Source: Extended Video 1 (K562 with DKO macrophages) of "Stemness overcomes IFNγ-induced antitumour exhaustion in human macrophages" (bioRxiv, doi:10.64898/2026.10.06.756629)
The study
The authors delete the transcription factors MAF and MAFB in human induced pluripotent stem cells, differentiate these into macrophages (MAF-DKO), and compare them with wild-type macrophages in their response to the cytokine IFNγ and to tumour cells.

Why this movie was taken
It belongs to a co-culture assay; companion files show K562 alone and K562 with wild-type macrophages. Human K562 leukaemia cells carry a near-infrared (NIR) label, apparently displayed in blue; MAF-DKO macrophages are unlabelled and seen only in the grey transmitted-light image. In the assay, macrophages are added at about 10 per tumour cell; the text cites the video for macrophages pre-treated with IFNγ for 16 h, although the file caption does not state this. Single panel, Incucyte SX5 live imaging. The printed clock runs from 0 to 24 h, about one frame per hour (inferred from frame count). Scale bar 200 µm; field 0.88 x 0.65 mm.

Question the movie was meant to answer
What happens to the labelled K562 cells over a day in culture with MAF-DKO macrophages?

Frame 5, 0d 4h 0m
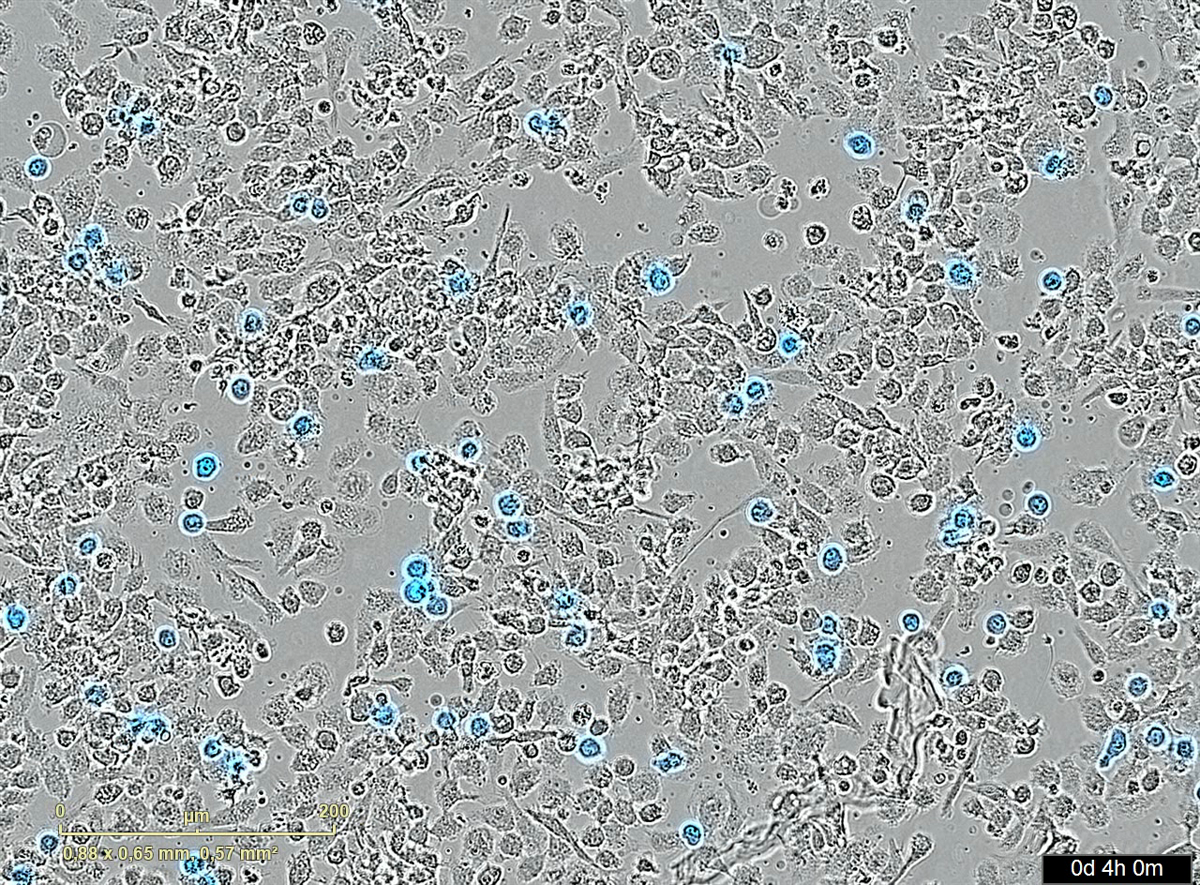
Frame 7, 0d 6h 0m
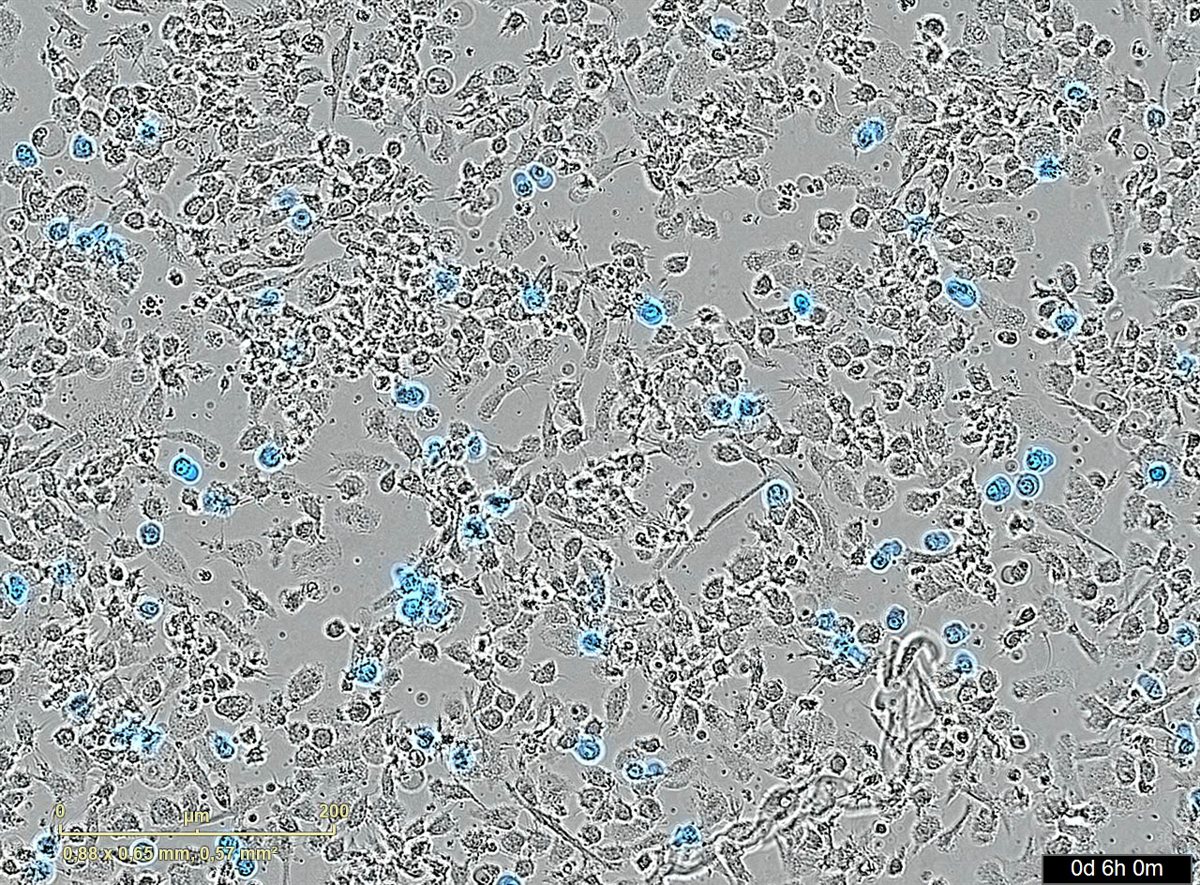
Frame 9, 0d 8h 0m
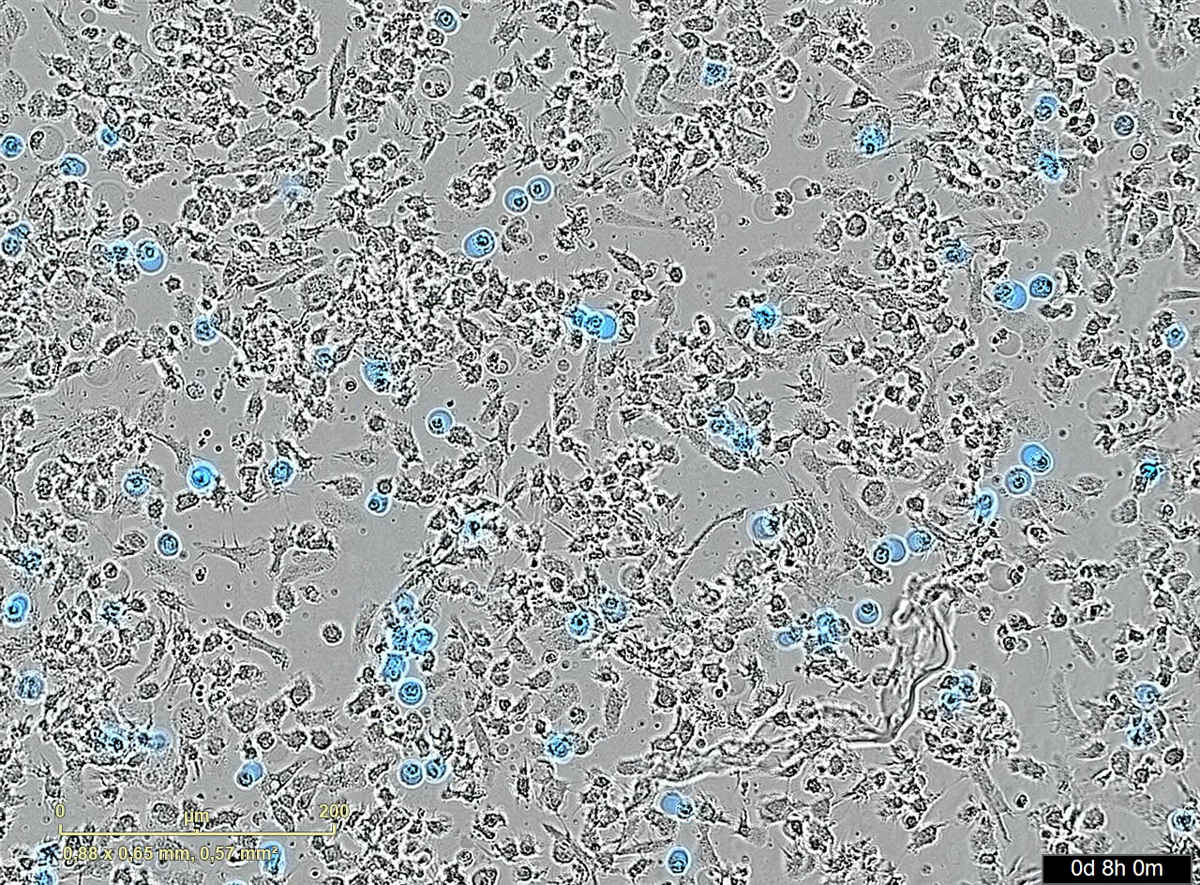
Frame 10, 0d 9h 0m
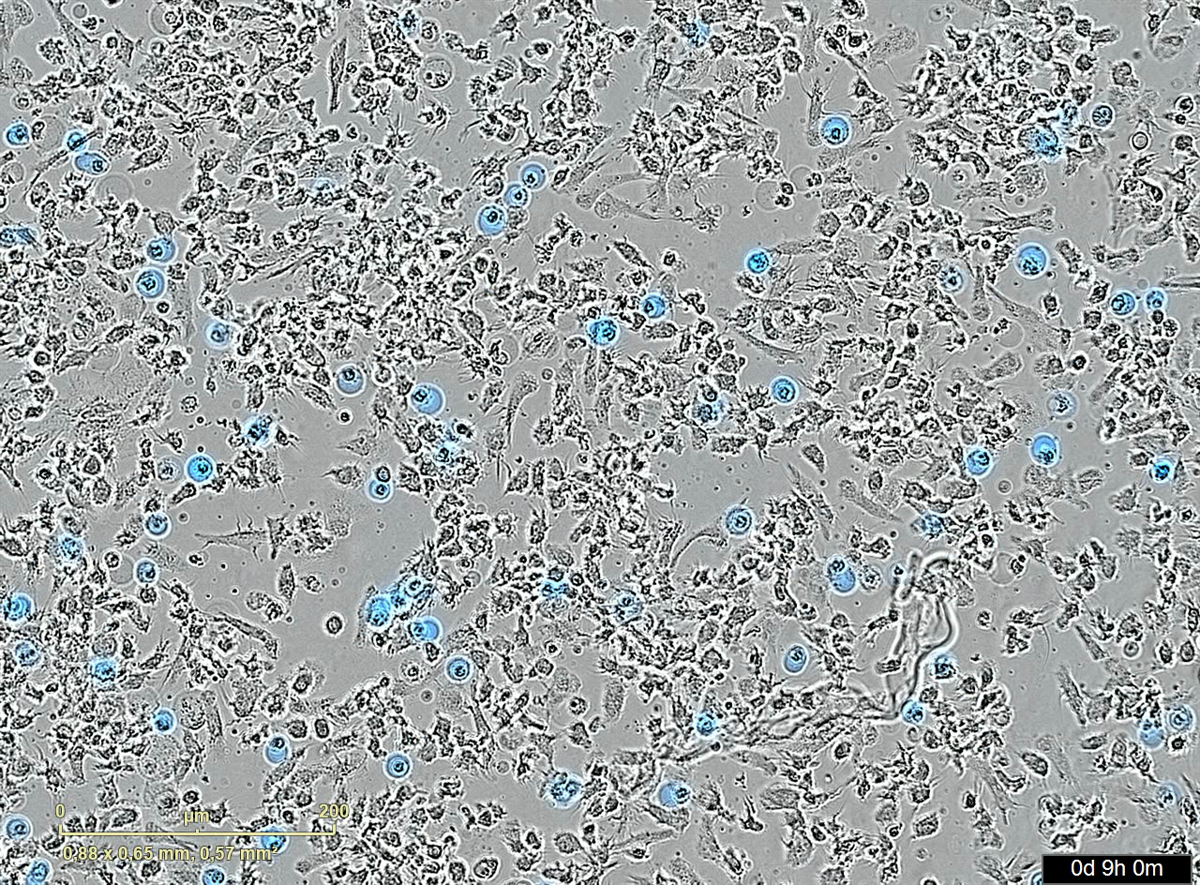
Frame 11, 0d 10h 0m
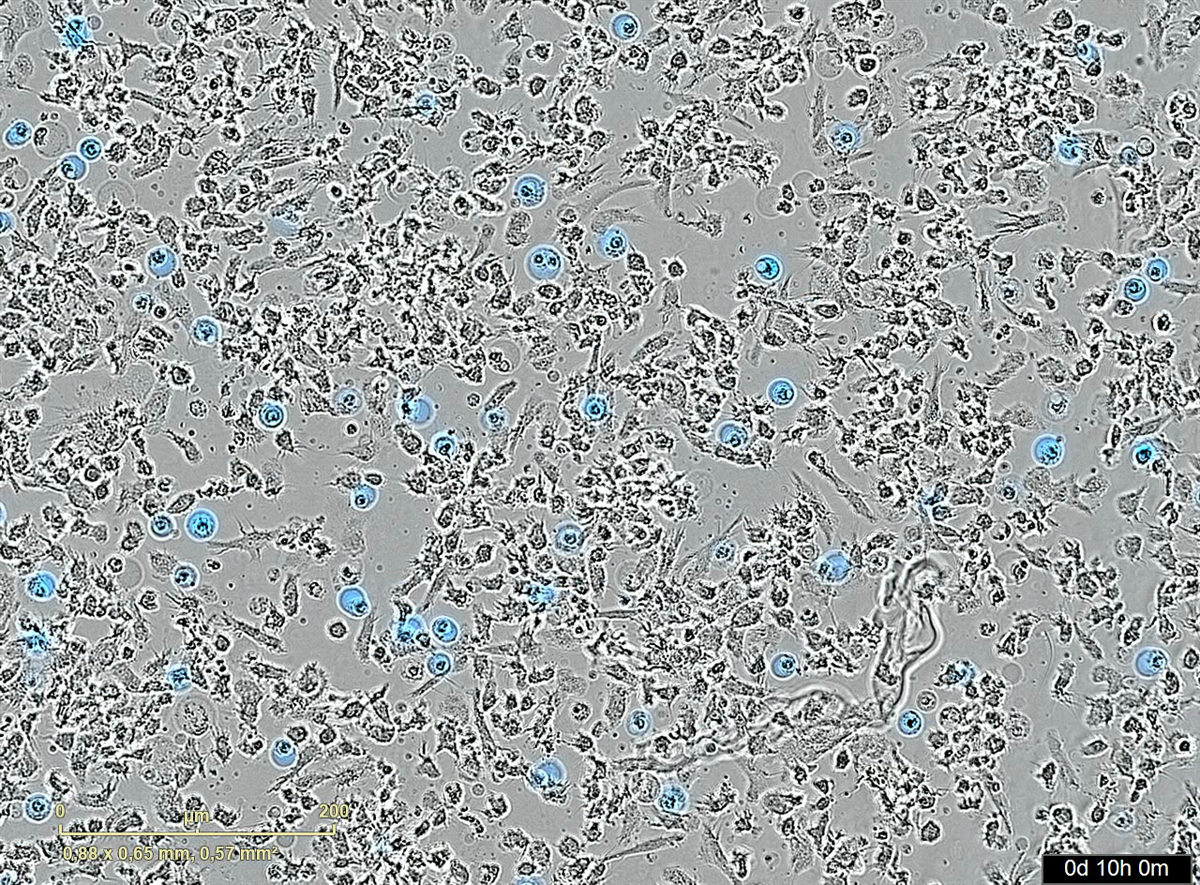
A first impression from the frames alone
K562 cells swell as a near-synchronous wave rather than one contact at a time. Seen: label widening is detectable by 4 h, the first lobes appear at 5-6 h, and by 8 h much of the population is ballooned, including cells in gaps with no visible macrophage contact. Inference: killing by independent random encounters should start early and spread out in time. A shared lag followed by a wave suits a soluble factor crossing a threshold, or a fixed death programme started by contacts made in the first hours. These give different predictions about distance and contact history. Hourly frames cannot decide.

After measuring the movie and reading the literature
Tumour cells' label spreads before it disappears
In one field with MAF/MAFB-deleted macrophages, the fluorescent label of most leukaemia cells (46 of 58 measured at 7 h, against 6 of 53 at 2 h and none of 44 in leukaemia cells alone at 7 h) spread outward hours before labelled cells disappeared, but macrophages were so dense that the movie cannot show whether contact or a secreted factor was responsible.

The test that would decide between a soluble factor and contact cannot be made here: almost no K562 cell lay away from macrophages, cells were not tracked, and there is one hourly field with DKO macrophages. The mechanism is therefore untested.

What is seen is a spread of label in most K562 cells. Cells whose rim label exceeded 0.6 of centre label went from 6 of 53 at 2 h to 34 of 56 at 4 h and 46 of 58 at 7 h, against 0 of 44 in K562 alone and about 15 of 76 with wild-type macrophages at 7 h. Median label width rose from 12.6 to 17.6 um over 8 h while K562 alone stayed near 11. A stricter sample gave 100% at 7 h, but I keep the lower count. DKO label was already somewhat broader at 0 h.

Swelling is less secure than the first reader thought. The outline was larger than in K562 alone at 4-5 h, indistinguishable at 6 h (0.38 v 0.37), and clearly larger from 8 h (0.62 v 0.33) to 12 h (0.86 v 0.20). Single label-filled lobes are visible from 5 h in some cells. Strong enlargement involved 29% at 8 h, so 'much of the population ballooned' is not confirmed. Labelled cells then fell from 64 at 9 h to 15 at 15 h.

Near-synchrony is not established. At 3 h a single shifted population fits best, at 6-7 h a mixture is slightly better, and by threshold a memoryless process with about 1 h lag was the best of three models. Random encounters with dense macrophages could give that.

Local macrophage cover did not predict label width in 13 of 14 DKO frames, which leans towards a diffusible factor. Against it: a cover effect at 8 h, clustering at 12 h, and positive cover effects at several times in the wild-type movie. Higher TNF and oxidants from IFNg-treated DKO macrophages keep the soluble route open; survival of K562 for profiling 72 h after TNF makes TNF alone less likely.

The vector is Nuclight NIR, normally nuclear, so spread may mean lost nuclear confinement; no marker tests this. The paper reports elimination and plots counts, not this sequence in what I read. Contact-dependent membrane damage by macrophages is known, as is soluble killing; what remains new is a timing description in one field. Next: transwell, conditioned medium and a viability dye at minutes resolution, scoring label spread per tracked cell.

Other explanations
Rivals 1 and 2 are the two possible routes within the best explanation; they are not separated here.
1. Soluble factor crossing a threshold, about 30%. For: no relation to macrophage cover in 13 of 14 DKO frames and no neighbour clustering at 2-11 h; IFNg-treated DKO macrophages secrete >20-fold more TNF and make more ROS. Against: cover effect at 8 h (rho 0.40-0.41) and clustering at 12 h in DKO; positive cover relation in WT at several times; cover nearly saturated, so the null is weak; wild-type K562 were profiled 72 h after TNF, so TNF alone is unlikely to suffice (inference).
2. Contact-started injury followed by a fixed cell programme, about 40%. For: near-universal proximity and the positive cover results just listed; memoryless onset with short lag was the best of three fits; contact-dependent macrophage membrane damage is known. Against: no cover dependence at 2-5 h in DKO, when label spread occurs.
3. General medium exhaustion or acidification, about 12%. For: DKO macrophages also retract in the same hours. Against: crowded WT co-culture lacks the majority response; Methods give the same daily medium change for the assay.
4. Defocus, bleaching or display artefact, about 8%. For: clipped overlay, broader DKO label at 0 h. Against: effect survives exclusion of blue-saturated pixels, label-filled lobes are visible, K562 alone stays constant.
5. Phagocytosis as the main route, about 5%. Against: affected cells are seen as separate round cells in gaps; not counted.

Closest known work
Nearest: PMC12216399 (opened at passages): CAR-macrophages damage cancer-cell plasma membrane, and sensitisation by ATG9A loss needs direct contact. Same: macrophage killing by membrane damage, Incucyte with a NucLight label. Differs: CAR-directed, ovarian cells, days. Left as new: an hourly description of label spread before label loss in K562 with non-CAR MAF-DKO macrophages, in one field, without mechanism.
PMC4449231 (opened at passages): mouse resident macrophages kill L929 through nitric oxide across a transwell. Same: soluble killing. Differs: mouse, 24-72 h, no single-cell timing.
PMC1977957 (opened, first part): human monocytes kill K562 depending on density; cytotoxic factor only during co-culture. Same: target and density dependence. Differs: 16 h chromium release, no imaging.
PMC2009628 (not opened, abstract opening): unstimulated rodent macrophages lyse targets after a 12-20 h lag. Same: lag. Differs: longer, no imaging.
PMC10742831 (opened at passages): K562 responses to TNF at 72 h; bears on rival 1.

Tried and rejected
Fixed-threshold object size: dominated by fluorescence glow. Flat-texture detector for lobes: missed visibly lobed cells and fired in the control; its null is not counted. One- versus two-Gaussian test: about 10% power; in K562 alone it even favoured two groups in several frames. Logistic onset fit converged poorly. Display-model test failed once and was rerun. 'All cells spread by 7 h' withdrawn because the looser sample gave 46 of 58. 'Swelling from 4 h' withdrawn because the halo overlaps the control at 6 h. Single-cell tracking was not attempted: hourly movement and crowding.

